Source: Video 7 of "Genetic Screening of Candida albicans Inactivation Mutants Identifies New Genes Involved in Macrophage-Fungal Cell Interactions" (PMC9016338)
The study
The authors screen a library of conditional mutants of the fungus Candida albicans by live imaging with cultured macrophages, then make deletion mutants of selected genes and compare how macrophages recognise and engulf them relative to wild type.

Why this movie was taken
It is the wild-type reference, filmed without any mutant in the same well, for comparison with a separate movie of a GFP-tagged opy1 deletion mutant (Video 6). The fungus is the CAI4 strain expressing a red fluorescent protein (mCherry, called RFP), so fungal cells are red. The macrophages are the mouse line RAW 264.7, unlabelled and seen in transmitted light. Single panel, red overlaid on transmitted light, 40X objective, at 37 °C and 5% CO2. The recording lasts 4 h in 49 frames, which fits the 5 min interval given for the screening assay. No clock or scale bar is visible in the frames supplied.

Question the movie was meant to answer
When, and how often, do macrophages take up wild-type fungal cells over 4 h, and what do both cell types look like over that time?

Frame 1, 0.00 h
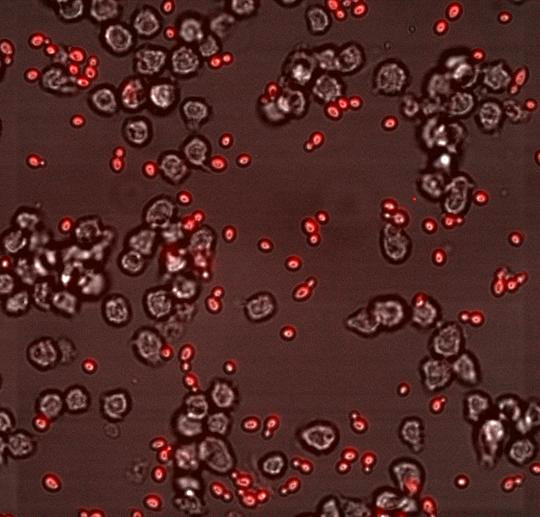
Two cell populations share this well: RAW 264.7 macrophages and wild-type *Candida albicans* whose cytoplasm carries mCherry. In other work, macrophages recognise the fungal wall through receptors for its mannans and for β-glucan, which is largely masked by the outer mannan and better exposed at bud scars. Receptor binding drives actin to push membrane around the yeast, sealing it in a phagosome that then acidifies. The fungus has a counter-strategy: 37 °C and 5% CO2, and serum if present, favour a switch from budding to hyphal growth, which can hinder engulfment or break a macrophage open from within. The film sets the wild-type timing of that contest.

At the start, nearly all the fungi are oval yeast, many with a bud attached, so they entered the assay actively dividing; no clear hyphae are visible. Most lie free between macrophages, so uptake is still limited mainly by encounter. Some already touch a macrophage, and a few macrophages contain blurred mCherry signal, probably early uptake before filming, although yeast lying above or below them would look similar. The macrophages are mostly rounded, single or clumped, with only a few elongated or extending a thin process, which suggests that many are not yet well spread.

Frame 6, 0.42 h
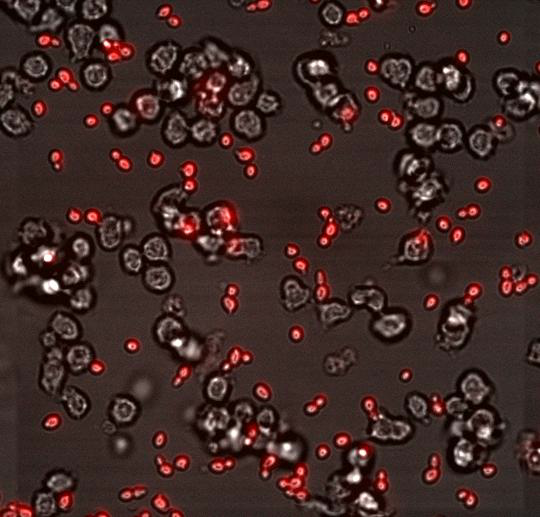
Macrophages are now finding yeast by moving to them, and contact is sometimes followed quickly by engulfment. They change position and neighbours from frame to frame, while most free yeast barely shift relative to one another. Drift therefore cannot explain the macrophage movement, though some loosely attached cells may be rolling rather than crawling. In the clearest case, right of centre, a lone macrophage touched a yeast group at the start. By about 0.17 h mCherry lay within its outline, and it stayed with the cell as it moved. That fits receptor-triggered, actin-driven closure of a phagosome within roughly 10 min, although transmitted light cannot prove sealing.

Contact is not enough on its own: in the upper left, a macrophage extended a process to a yeast, then withdrew and left it behind, perhaps because too few receptors engaged. More mCherry now sits within the upper clump, but overlapping cells obscure individual uptake events. Most yeast remain free, oval and often budded, with no clear hyphae.

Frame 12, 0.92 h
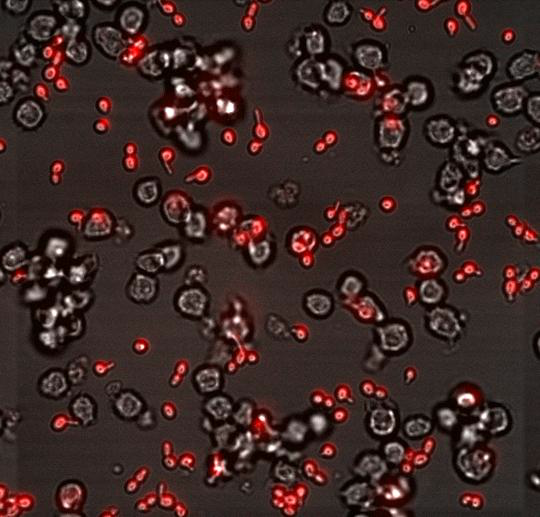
The fungus has begun its switch to hyphal growth while uptake continues. From about 0.50 h, free yeast that touch no macrophage push out narrow germ tubes, some now about as long as the mother cell, so contact is not required. Warmth and CO2 are probably the cues; in other work they act through cAMP–PKA signalling, which focuses secretion and wall synthesis at one tip. The switch is asynchronous: several budded pairs look almost unchanged, perhaps because of cell-cycle stage.

Macrophages still engulf in steps. At the left, one touches a pair at 0.50 h and holds mCherry within its outline by 0.67 h; the cell it takes already carries a short tip, while the partner stays outside and its own tube lengthens. Near the centre, a macrophage at the edge of the neighbouring cluster, already holding mCherry, touches two more fungi by 0.67–0.75 h; by 0.83 h only one is left attached outside, so the other was probably taken in. Lower down, mCherry is stretched between two macrophages at 0.83 h, suggesting that both gripped the same prey. Tubes should make later meals longer and harder to enclose.

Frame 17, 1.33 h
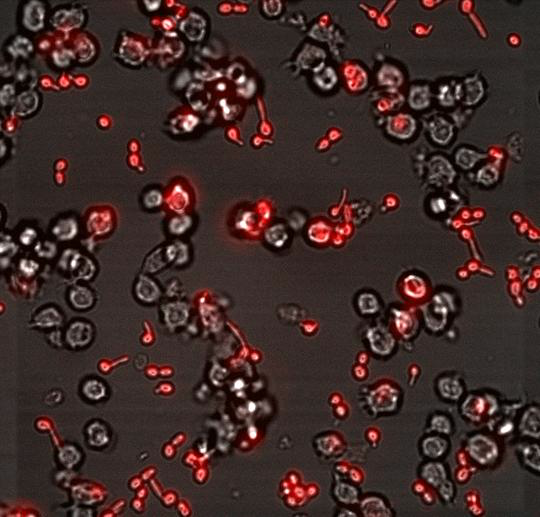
Short germ tubes do not yet protect the fungus, because macrophages are engulfing filamentous cells almost as fast as yeast. Left of centre, a macrophage already holding mCherry touches two germinated cells at 1.08 h, draws them together by 1.17 h, and has most or all of their signal within its outline by 1.25–1.33 h. This weakens my earlier expectation of harder meals, at least for tubes about one mother-cell long. Actin probably advances along the tube as receptors engage successive stretches of wall.

Macrophages also feed repeatedly: the left-hand cell that had left a partner outside appears to take it in between 1.08 and 1.17 h. Uptake is not always completed, though. Below centre, a tube remains in contact with a macrophage while its mother cell stays outside throughout.

Free fungi keep extending at the tip, some tubes now reaching two or more mother-cell lengths. A few budded pairs still show no tube, so germination remains asynchronous.

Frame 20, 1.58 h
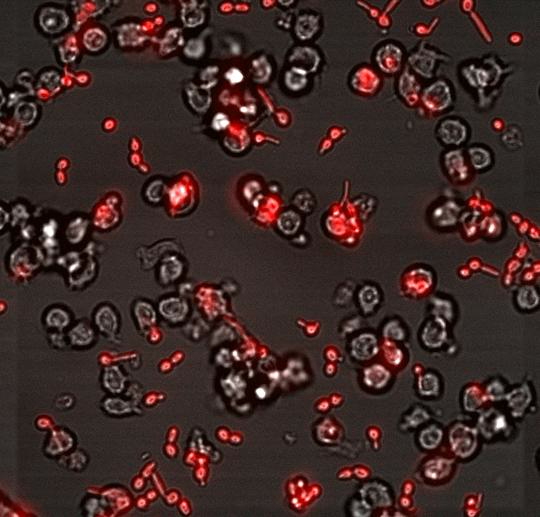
Macrophages are now handling germinated fungi from different ends, and enclosure can stall partway. Near the centre, the macrophage carrying several outside fungi holds them at its surface through 1.50 h, then draws most against or within its outline by 1.58 h, leaving one tube projecting. Binding therefore preceded this apparent uptake by a long delay, probably because several attached, branching targets need more membrane and actin-driven remodelling than one yeast. At the lower left, a macrophage that met a tube at its tip has moved over most of it, but the mother cell remains outside, consistent with a cup advancing along the filament.

Uptake elsewhere is quicker: a macrophage at the base of the upper clump reaches a germinated cell by 1.50 h and holds its signal by 1.58 h. The long-tubed neighbour pivots as its tip meets the clump, probably under macrophage pulling. To the right, macrophages move onto a mixed fungal group.

Some laggards are germinating too: the isolated budded pair beside the upper clump now bears short tips, while other pairs still show none.

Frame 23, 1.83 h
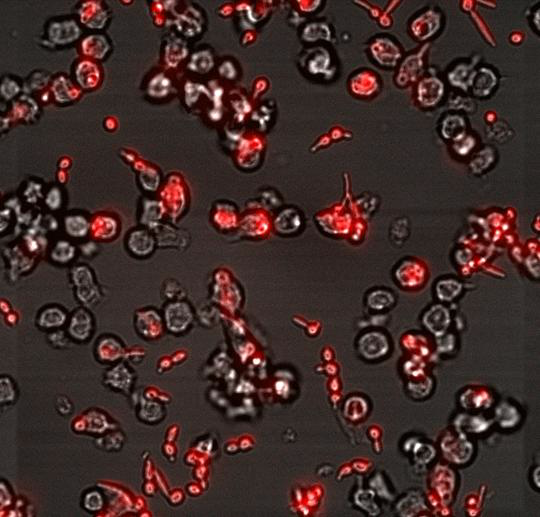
Macrophages are finishing several partial meals, so the stalls noted earlier were at least partly delays. At the lower left, the macrophage that had advanced along a tube now has the mother cell within its outline too, from about 1.75 h, which supports a cup that keeps extending along the filament. At the base of the upper clump, a germinated cell outside at 1.67 h is mostly inside by 1.75 h, tip projecting, and apparently enclosed by 1.83 h. Another germinated cell at the lower left is being taken mother-end first, with its tube still protruding.

Binding and engulfment remain separable. A small macrophage reaches the left-hand budded chain by 1.67 h and swings it around, yet the chain stays outside through 1.83 h, so adhesion and pulling need not quickly lead to closure. The central macrophage also still has its projecting tube.

On the right, macrophages and fungi have gathered into one crowded mass, obscuring individual uptake. Free fungi continue to lengthen, including the double-tipped pair beside the upper clump, while the single yeast farther left looks unchanged.

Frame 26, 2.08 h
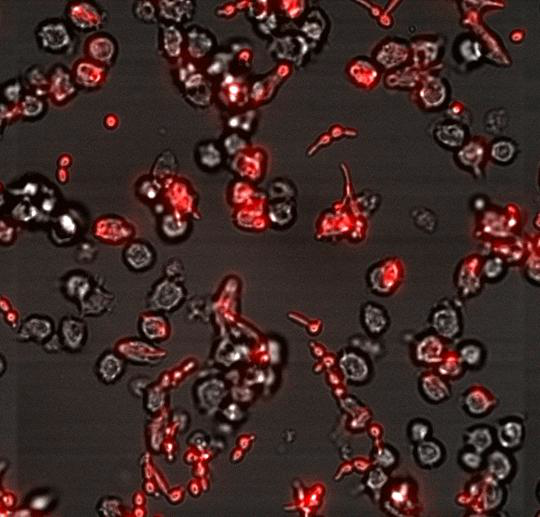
Macrophages are now completing filament meals by changing their own shape to fit the prey. The lower-left macrophage that took its target mother-end first has the whole tube within its outline by 1.92 h and remains spindle-shaped through 2.08 h. That suggests the stiff fungal wall is stretching the membrane and cortex. Near the upper right edge, a macrophage arriving around 2.00 h lies along a long filament by 2.08 h, while another stretches over the germinated cell beside the upper clump. Macrophages can therefore bind a filament side-on, although in J774.1 macrophages this contact leads to slower uptake than end-on contact (PMC3305454).

The left-hand budded chain is turned upright at 1.92 h and is no longer distinct outside by 2.00 h. Its handler has joined the mCherry-rich macrophage next to it, so uptake is plausible, but the chain could have been lifted out of focus.

The central macrophage still has not enclosed its tube, and the bare length has grown by about a third since 1.83 h, so tip growth is outrunning the cup. The isolated yeast and nearby budded pair at the left remain ungerminated.

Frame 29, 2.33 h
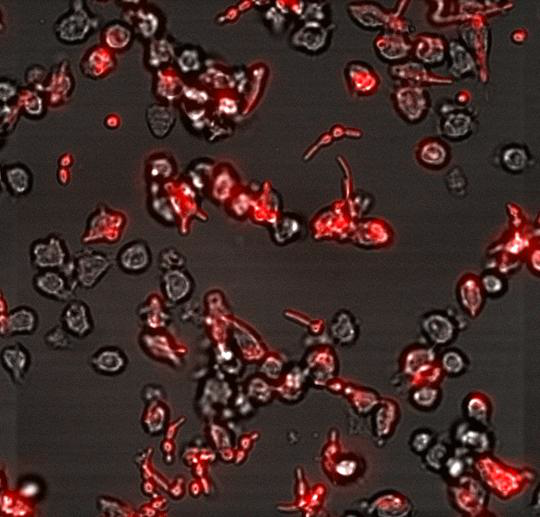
The contest is moving inside loaded macrophages, where engulfed fungi probably keep elongating. The heavily fed left-centre macrophage carries short mCherry-filled prongs at its edge by 2.25 h, and its oval neighbour to the left becomes angular by 2.33 h. A similar tip projects from the central chain of macrophages. Hyphae pushing on the membrane from within would explain this, though incomplete enclosure or a change in cell orientation could too. Rupture is not evident.

Uptake continues alongside. Below centre, macrophages reach the long free chain by 2.17 h, and by 2.33 h only a short stretch remains clearly outside, with the rest mostly within or against several cells. At the lower left, the spindle-shaped macrophage meets another chain at 2.17 h, which is no longer free by 2.25 h, so prior meals do not stop feeding.

The central macrophage's tube still projects. A second loaded macrophage crawls to its side by 2.33 h without visibly resolving the stall. The isolated yeast and budded pair remain ungerminated.

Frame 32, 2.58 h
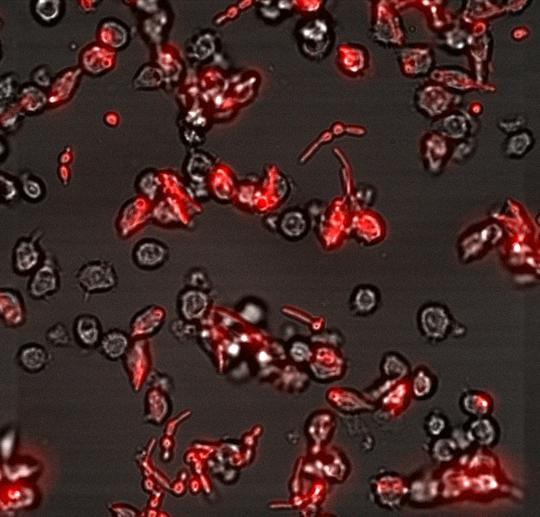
Loaded macrophages keep crawling and reshaping around rigid prey, so fungal growth has not visibly disabled them. The angular left-hand macrophage loses its points and is a smooth oval by 2.42 h, then reaches the heavily fed left-centre cell by 2.58 h. This reversal corrects my earlier reading: its angular outline need not have meant hyphae pushing outward, since cargo turning inside a motile cell would also explain it. The left-centre cell's prongs become less separate as its outline fills in around them, consistent with membrane and cortex stretched over stiff filaments.

Uptake below centre is nearly complete: the remaining exposed stretch of the long chain lies within a macrophage outline by 2.42 h. The neighbouring group packs into a dense mass crossed by long filaments, which hides cell boundaries. At the bottom, macrophages move onto the branched cluster, but some tubes remain outside.

Proximity still does not guarantee capture: an unlabelled macrophage beside the lone germinated cell moves away. The bare central tube keeps lengthening toward the free double-tipped fungus. The left-hand budded pair finally germinates, with a narrow tip at one end by 2.42 h and at both by 2.58 h, while the isolated yeast is still ungerminated.

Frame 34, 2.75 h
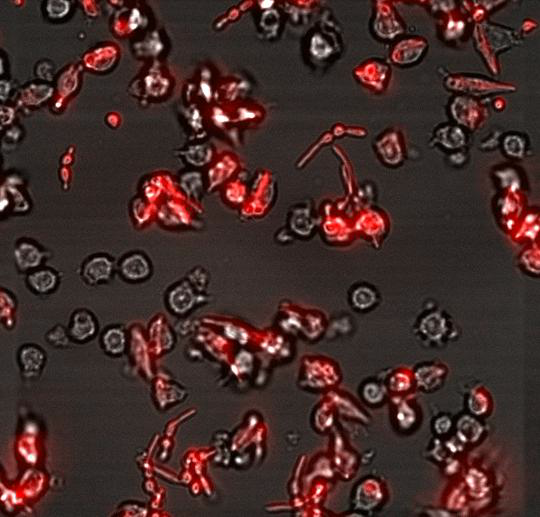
Late meals can still be fast once a macrophage engages properly. The lone germinated cell below centre is free at 2.58 h, has a macrophage against its mother end by 2.67 h, and lies mostly or wholly within a macrophage outline by 2.75 h. Its captor comes from the crowded group, while the macrophage that earlier moved away stays apart. The missed contact was therefore a delay rather than lasting resistance. At the bottom, a short chain beside the branched cluster is also gathered into a macrophage, which elongates around it, while the cluster's tubes stay exposed.

Internal filaments now set the shape of several macrophages. Near the upper right, one becomes a slender spindle around a lengthwise filament, probably because the stiff wall resists cortical tension.

The central tube still projects, so crowding by loaded macrophages has not stopped its growth, and its tip now lies just short of the free double-tipped fungus. The left-hand budded pair's two tips lengthen. The isolated yeast remains round, as does a small yeast near the upper right. Many macrophages without mCherry have no fungus within reach, so encounter still limits uptake.

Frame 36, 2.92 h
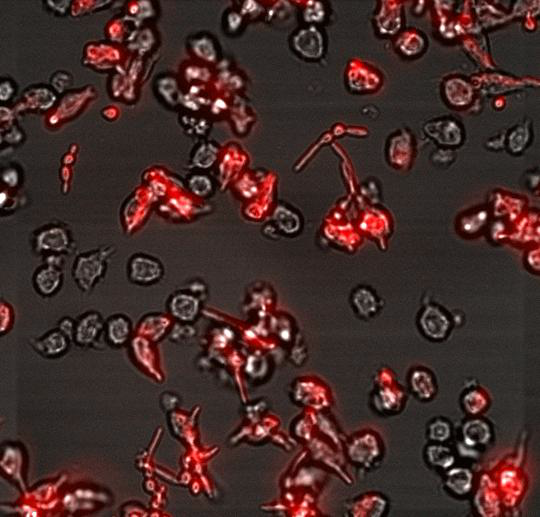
Engulfed filaments now stretch macrophages into branched shapes and, in places, project beyond them. In the crowded group below centre, filament tips already showing at 2.75 h are bared further as the cells reshape: by 2.92 h one long filament projects toward an unlabelled macrophage and another downward. This qualifies my earlier reading that uptake there was nearly complete: some filaments were probably only partly enclosed. Such large exposure within 10 min is better explained by macrophages shifting or rounding up along stiff tubes than by tip growth alone, and rupture is not evident.

Just below, the macrophage that gathered the short chain beside the bottom cluster goes from elongated to V-shaped at 2.83 h, then three-pronged, suggesting its membrane is draped over diverging tubes.

Feeding still continues. An already loaded macrophage touches the free upper tube of the bottom cluster at 2.83 h and covers most of it by 2.92 h, while neighbouring tubes remain exposed. The central tube, still bare, has grown until its tip meets the free double-tipped fungus, so two separate fungi now form one branched body. The isolated yeast is losing its round shape and is drawn to a point by 2.92 h, perhaps starting to germinate.

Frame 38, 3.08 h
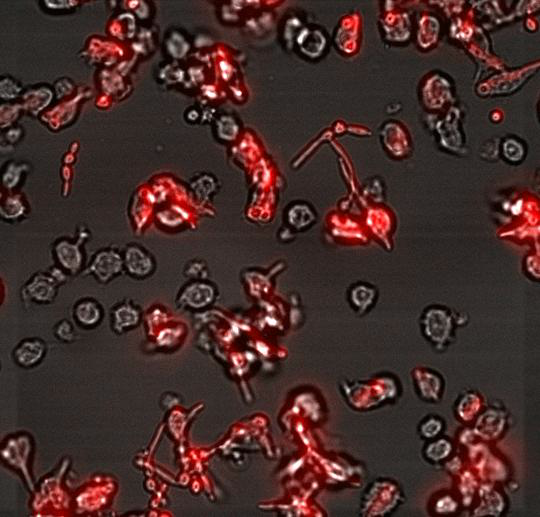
Loaded macrophages keep searching, and one finally reaches the isolated yeast at the upper left. That yeast lies free at 3.00 h. By 3.08 h a macrophage from the neighbouring clump touches it and it has shifted toward that cell, so it was probably out of reach rather than unrecognisable. It was teardrop-shaped just before contact but bears no tube, and enclosure is not yet clear.

Below centre, the three-pronged macrophage narrows at 3.00 h, then bridges to the branched cluster by 3.08 h, so carrying stiff cargo has not stopped it extending toward more prey.

Cargo is also being repacked. In the central chain, filaments line up along the column with two round mother cells at its end, and the spindle-shaped pair beside the crowded group becomes compact within 5 min. Such fast reversals suggest macrophage contraction and turning of cargo rather than fungal growth. The crowded group covers its upper filament again but exposes another. The long-exposed central tube now joins its macrophages to the double-tipped fungus, with a second tube running beside it. Left of centre, a tube projects clearly from the heavily fed macrophages by 3.00 h. Rupture is not evident.

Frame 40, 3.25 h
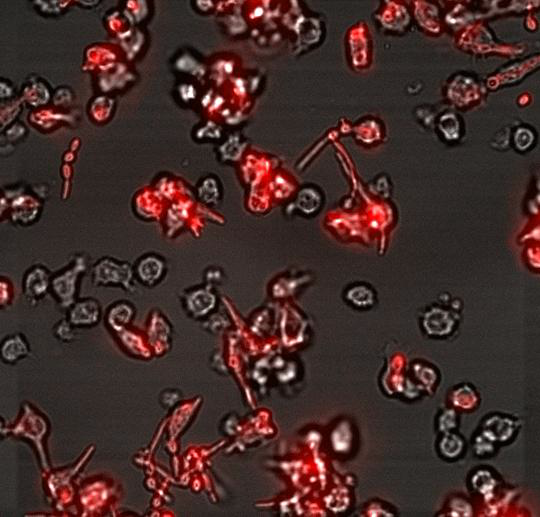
Macrophages finish a long-delayed catch and begin another. The isolated yeast that was being touched at the upper left lies within a small macrophage's outline by 3.17 h, and the round, loaded cell stands apart from its clump by 3.25 h. Apparent uptake within about 10 min of contact supports limited encounter, rather than poor recognition, as the reason this yeast survived outside.

The double-tipped fungus right of centre, free until now, is finally gripped. An already loaded macrophage crawls to its right-hand arm and covers the tip by 3.25 h. Its mother cells are already linked to other macrophages by the long-exposed central tube, whose base those cells hold. Touching or adhering fungi therefore form one rigid body with macrophages at several ends, which opposing cups probably cannot close around. This is shared capture, not complete uptake.

Beside the crowded group, the macrophage pair that had compacted is drawn out again into a curve, favouring reversible remodelling over growth. Below centre, long filaments are again exposed. Left of centre, a tube still projects. Rupture is still not evident, and the left-hand budded fungus remains free, both its outgrowths lengthening.

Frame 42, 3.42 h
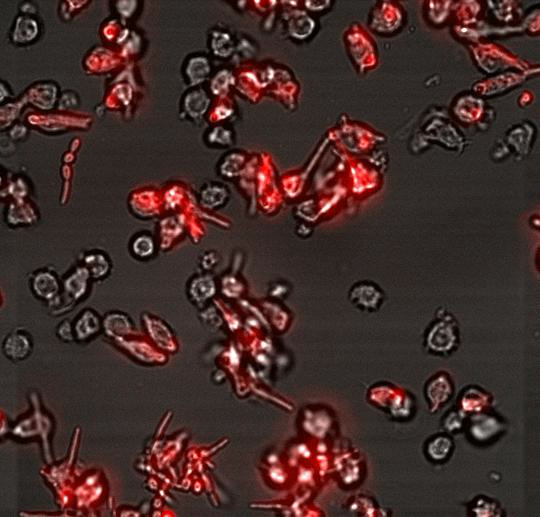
Capture of the double-tipped fungus right of centre has become a three-way hold. Its left arm, still bare at 3.25 h, touches a loaded macrophage of the central group at 3.33 h, and that cell caps the tip by 3.42 h. Meanwhile the right-arm macrophage spreads over the mother cells, and the group holding the base of the long-exposed central tube stretches up between the arms. The exposed shafts show that enclosure remains incomplete, probably because the abutting fungi act as one rigid body that joins the opposing cups.

Grip is also reversible. At the bottom cluster, the bridging macrophage releases its tube by 3.33 h and apparently joins the neighbouring mass. The macrophage on the upper tube draws back, re-exposing the tip by 3.42 h, and at the lower left a tube end that a macrophage had capped juts out beyond it by 3.42 h. These coverings were therefore not sealed uptake. In other work, macrophages hold long hyphae in incompletely sealed tubular phagosomes (PMC5897098).

The upper clump loosens, revealing loaded macrophages beside others without visible mCherry: prey is unevenly shared even there. The macrophage that took the late yeast remains mobile and rejoins its neighbours. The left-hand budded fungus is still free.

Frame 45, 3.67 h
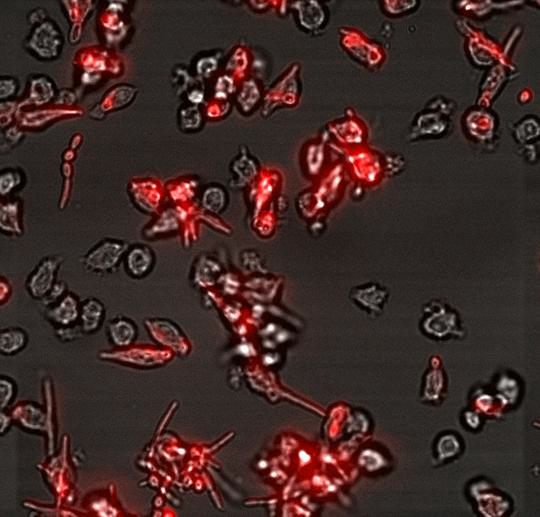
Macrophages are closing in on the double-tipped fungus right of centre. The cell capping its left arm breaks from the central group by 3.50 h and moves up the shaft, and by 3.67 h little of either arm remains bare. The central tube abutting it, exposed for so long, is now also largely hidden between macrophages. Opposing cups can therefore hide most of a branching body, though probably none seals it completely.

Elsewhere, hold is still incomplete. Left of centre, a macrophage shifts aside, and the tube that has projected there since about 3.00 h is joined by other bare tubes. At the bottom cluster the upper tube is barer than before. Rigid prey probably stays linked to cups that can slip back.

The crowded group's long lower filament meets a loaded macrophage that has crawled from the right since 3.42 h. The filament and its attached cell shift together, so pulling or movement, rather than growth, explains most of its advance. Farther right, a round fungal end bulges from a small spindle-shaped macrophage, so its meal is either incompletely covered or stretching the cell.

The left-hand budded fungus, still untouched, has lengthened by about an eighth since 3.42 h, showing how steadily a free filament grows. Rupture is not evident.

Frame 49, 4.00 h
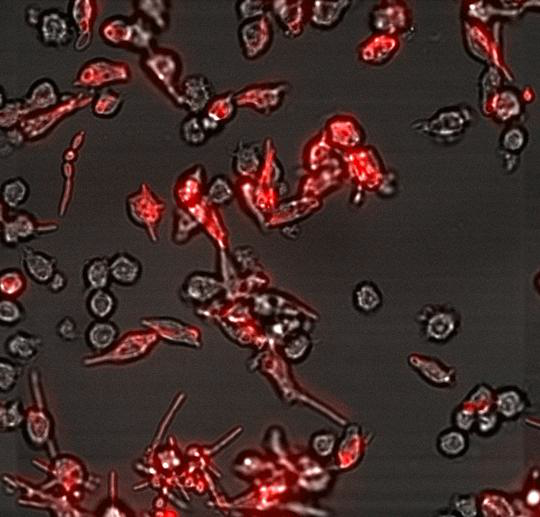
Macrophages end the film still remodelling around prey they cannot easily enclose. Left of centre, the projecting, splayed tubes are swept into a parallel bundle by 3.92 h. By 4.00 h they lie mostly within a tapering outline that meets a pale process from the crowded group. Such rapid gathering suggests macrophage contraction and membrane advance, perhaps aided by neighbours pulling, rather than fungal growth. A loaded macrophage that has separated from that group bears spikes on several sides, probably from rigid cargo pressing outward or left uncovered.

Right of centre, a macrophage holding the captured fungi stretches back to the central group by 3.92 h. At the lower left, the macrophage beside the long tube whose end it had lost now wraps the tube's middle by 3.92 h, with bare tube on both sides. The crowded group's lower filament loses its macrophage at 3.83 h and meets one again by 4.00 h, showing reversible grip. At the upper right, a macrophage has just reached a small yeast that still has no tube.

The left-hand budded fungus remains free and has about doubled in length since 2.75 h, and the bottom cluster's tubes remain exposed. By 4 h, then, wild-type uptake is widespread but incomplete, limited by both encounter and filament shape; rupture is not evident.

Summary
Uptake here depends on encounter, receptor-triggered actin cups and prey shape. At 0.00 h the *Candida* are oval, often budded yeast, mostly free among rounded RAW 264.7 macrophages. Crawling macrophages find them, and apparent engulfment can follow contact within about 10 min (first clear case by 0.17 h). From about 0.50 h, free yeast form germ tubes, so macrophage contact is not required; warmth and CO2 are probable cues. Short tubes do not prevent uptake (1.08–1.33 h), as in J774.1 macrophages, where hyphal length below 20 µm had no effect on engulfment rate (PMC3305454). Cups apparently advance along filaments (1.58–1.83 h). Longer or branched fungi stall enclosure: the central tube stays bare from 1.58 h until after 3.4 h and outgrows its cup, until its tip meets a free double-tipped fungus by 2.92 h. Several macrophages then share the joined pair. After about 2 h, stiff filaments stretch many macrophages into spindles or prongs, yet these cells still crawl, feed and sometimes become compact again. At 4.00 h most fungi in view are inside or against macrophages, while many tubes still protrude. Rupture is not evident.

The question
Partly answered. Uptake starts within minutes, possibly before filming, and continues beyond 3 h: 0.00–0.17 h shows an early case, 2.58–2.75 h a late filament, and 3.08–3.25 h a late yeast. It is common and repeated, but uneven: at 4.00 h some macrophages hold several fungi and many show no mCherry. The movie gives no reliable rate, because clumps hide events, cells cross the field edge, and transmitted light cannot prove phagosome closure. The change in appearance is clear: yeast become filaments, and loaded macrophages go from round to elongated or branched (compare 0.00, 1.58, 2.58 and 4.00 h). A second wild-type recording from the study (Video 9) follows the same broad course. This movie alone, without the mutant, allows no comparison with it.

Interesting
1. *Uneven germination.* One isolated yeast stays round until about 2.8 h, turns teardrop-shaped, and is taken in by 3.17 h. A nearby budded pair forms tips only from about 2.42 h, then roughly doubles in length between 2.75 and 4.00 h; a small yeast at the upper right has no tube even at 4.00 h. Neighbours had long tubes hours earlier. This could reflect cell-cycle stage, age or damage, though the pair's later growth argues against lasting damage there. I am confident of the delay, not its cause. Test: film fungi alone with cell-cycle and viability reporters.

2. *Reversible, shared grip.* Macrophages hold two abutting fungi from several ends (3.25–3.67 h), and tubes thought covered reappear (3.42–3.67 h). Opposing open cups may slip along a rigid body. In other work, hyphae sit in unsealed tubular phagosomes stabilised by an actin cuff, which RAW 264.7 cells not engineered to express Dectin-1 rarely form (PMC5897098); a weak cuff could explain the slipping. I am fairly confident of the re-exposure, less of the mechanism, and cannot tell whether the two fungi merely touch or adhere. Test: actin-reporter macrophages with and without added Dectin-1, in 3D, with a wall dye added late to mark exposed fungus.

3. *Unequal feeding.* Loaded macrophages keep feeding while others stay without mCherry. Local prey supply probably explains much of this, but earlier meals or receptor levels could contribute. I am confident of the imbalance, unsure of its cause. Test: track contacts and uptake per macrophage at uniform prey density, with receptor staining.

